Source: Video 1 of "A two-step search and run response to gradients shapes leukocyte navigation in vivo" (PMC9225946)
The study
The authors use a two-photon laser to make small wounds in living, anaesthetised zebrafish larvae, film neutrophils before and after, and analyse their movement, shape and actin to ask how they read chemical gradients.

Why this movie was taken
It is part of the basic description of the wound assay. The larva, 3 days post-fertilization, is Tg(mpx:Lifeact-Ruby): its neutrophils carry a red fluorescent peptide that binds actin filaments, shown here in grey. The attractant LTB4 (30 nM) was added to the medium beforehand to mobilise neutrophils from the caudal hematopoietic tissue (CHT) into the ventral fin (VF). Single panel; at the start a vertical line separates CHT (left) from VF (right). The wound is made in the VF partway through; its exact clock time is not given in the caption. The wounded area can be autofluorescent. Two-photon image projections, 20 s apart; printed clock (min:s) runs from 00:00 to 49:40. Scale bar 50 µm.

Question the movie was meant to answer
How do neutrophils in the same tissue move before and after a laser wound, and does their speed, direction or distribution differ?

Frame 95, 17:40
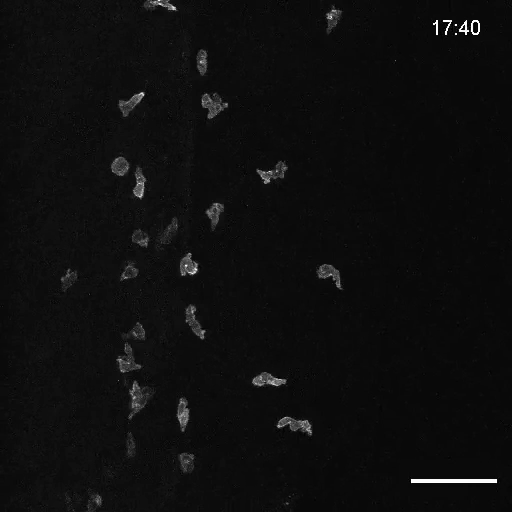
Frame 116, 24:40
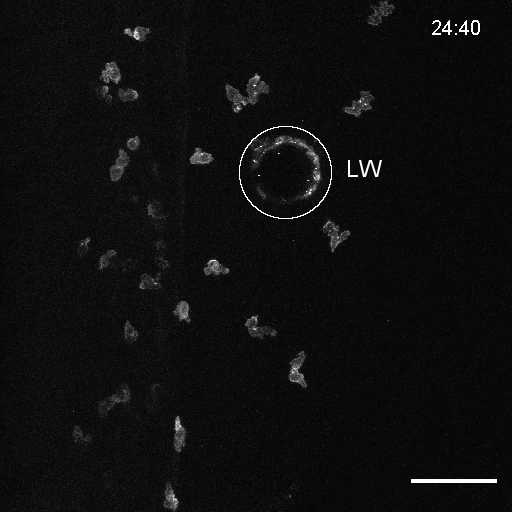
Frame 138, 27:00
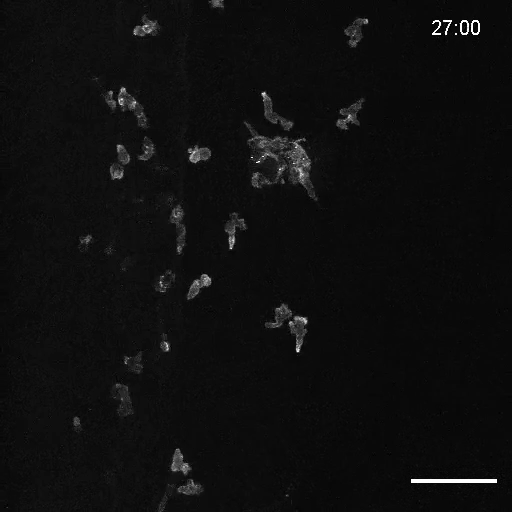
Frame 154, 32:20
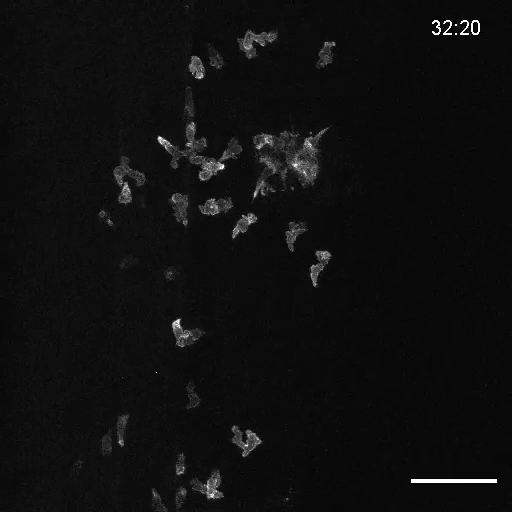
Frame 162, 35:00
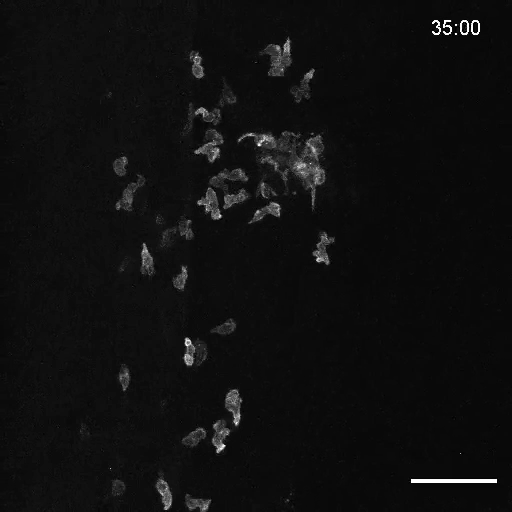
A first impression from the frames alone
Field-wide pause and shortening of neutrophils before the directed run. Seen: at 24:40–25:00 most fin neutrophils are shorter and more rounded or lobed than before, and they move little until about 25:40 in both fin and CHT. By 26:40 many are elongated, with tails pointing away from the wound. Inference: near-simultaneous slowing across more than 100 µm suggests a fast tissue-wide signal (calcium, ATP, osmotic or mechanical) that resets polarity before a slower directional cue. Direct laser effects or the imaging gap could also explain it. Only about three intervals cover the pause, so its size is uncertain.

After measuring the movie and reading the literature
Neutrophils nearly halt after a laser wound
For about a minute after a laser wound in one fish larva, most neutrophils, including most of those over 100 µm away in the neighbouring blood-forming tissue, slow almost to a stop before moving again; the paper already reports this slowing for fin cells, and whether it is caused by the wound itself was not tested with a sham laser scan.

No sham laser scan or calcium reporter exists in these files, so the cause of what follows is untested.

After a laser wound in the fin of this larva, most neutrophils nearly stop for about a minute. In the caudal hematopoietic tissue 14 of 15, 11 of 16 and 11 of 13 cells were quieter than the pre-wound median in three successive intervals from 24:40 to 25:40, the quietest such stretch of 147. Those at least 100 µm away did the same (9 of 10, 8 of 11, 9 of 10), though another window matched or beat them (rank 2). Fin cells leaned the same way (19 of 26 cell-steps) but stayed inside their normal range (rank 8), and the few farthest fin cells did not hold still. So 'field-wide' is fair for the CHT and only suggestive for the fin.

The first reader's onset is wrong. Between 24:00 and 24:20 cells move as far as they usually do in three to four intervals, so the clock probably hides about a minute (inference). Between 24:20 and 24:40 several fin cells jump 3-9 µm toward the wound with shape kept, which suggests tissue recoil. Shortening is within normal length for the fin and absent in the CHT; elongation near 26:20 is real.

Repeats are thin. Video 4A is a crop of this same recording. Of five independent clips, two halt clearly (8B and 8C), the DMSO clip is marginal, the head clip slight and one uninformative. Both clear clips carry drugs that themselves slow cells after wounding or prolong searching. Only 8B supports the CHT part.

The core is the source paper's own headline: neutrophils decelerate in the first 2-4 min, plotted in Fig. 3B, with a transient uniform rise in attractant as the proposed cause. CHT tracks were excluded there. What is left as new is that CHT cells share the pause, in one untreated larva.

A fast tissue-wide trigger is possible: PMC7372224 describes a tissue-wide neutrophil calcium wave fading within 30 s of laser wounding, and arrest with ionophore. This movie cannot show it; the pause begins later and lasts longer, and 20 s sampling hides any spread. Attractant, direct laser effect and shorter post-wound sampling also remain open.

The useful test is a sub-threshold scan with a calcium reporter, 2 s intervals and true time stamps.

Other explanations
1) Tissue-wide calcium or ATP signal. For: PMC7372224 reports a tissue-wide neutrophil calcium wave fading within 30 s of laser wounding, and arrest with calcium ionophore; cells >=100 um away pause in the first clean interval. Against: no calcium channel here; the pause begins after, and outlasts, such a wave; 20 s cannot resolve spread. About 0.3 as a contributor.
2) Transient uniform rise of attractant (authors' proposal). Equally untested; about 0.4 as a contributor.
3) Mechanical recoil. For: 3-9 um inward jumps at kept shape. Against: CHT cells show no such jump yet pause most. About 0.1.
4) Timing artefact: a hidden gap is likely at 24:00-24:20; if stacks just after the wound were closer in time, cells would look slow. Against: Methods mention no such change; halts in 8B and 8C last over a minute; the wound ring visibly shrinks from 24:40. About 0.15.
5) Direct laser or heat effect: untested, about 0.1.
6) Chance: CHT window rank 1 of 147, but >=100 um subset rank 2 and fin rank 8; about 0.05 for CHT, not excluded for fin alone. Contributors can coexist, so these do not sum to 1.

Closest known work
PMC9225946 (source, opened): same stop-then-run, 21 fin cells from 9 larvae; what is left is only the CHT cells and the distance. PMC7372224 (passages opened): same lab's assay, tissue-wide neutrophil calcium wave within 30 s and arrest with ionophore or on contact with necrotic tissue; passages read do not link the early wave to a pause. PMC12880755 (passages opened): model reusing the source's speed trace; no new pause data in those passages. PMC3629559, PMC8032883, PMC13206805 (abstracts only): calcium at wounds in fly epidermis or fish macrophages; no neutrophil pause stated.

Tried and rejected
Rounding or shortening: absent in CHT, within normal range for fin length. Field shift at 24:20: rejected. Onset at 24:20: rejected. Video 4A as a repeat: rejected. Delay with distance: CHT <100 um 5 of 5, 4 of 5, 2 of 3 and >=100 um 9 of 10, 8 of 11, 9 of 10, so no delay seen, but too few cells and too coarse a time step to exclude one. Fin bins 110-150 um (0.51, 0.78, 0.58) and beyond 150 um (0.30, 0.47, 0.79) do not show a steady halt; very few cells. Centroid speeds near the wound: unreliable, cells merge. Template steps quantised at 0.58 um. A faint arc one step before the LW label here and in Videos 8B-D means the wound may precede the label, or is a codec ghost; unresolved.

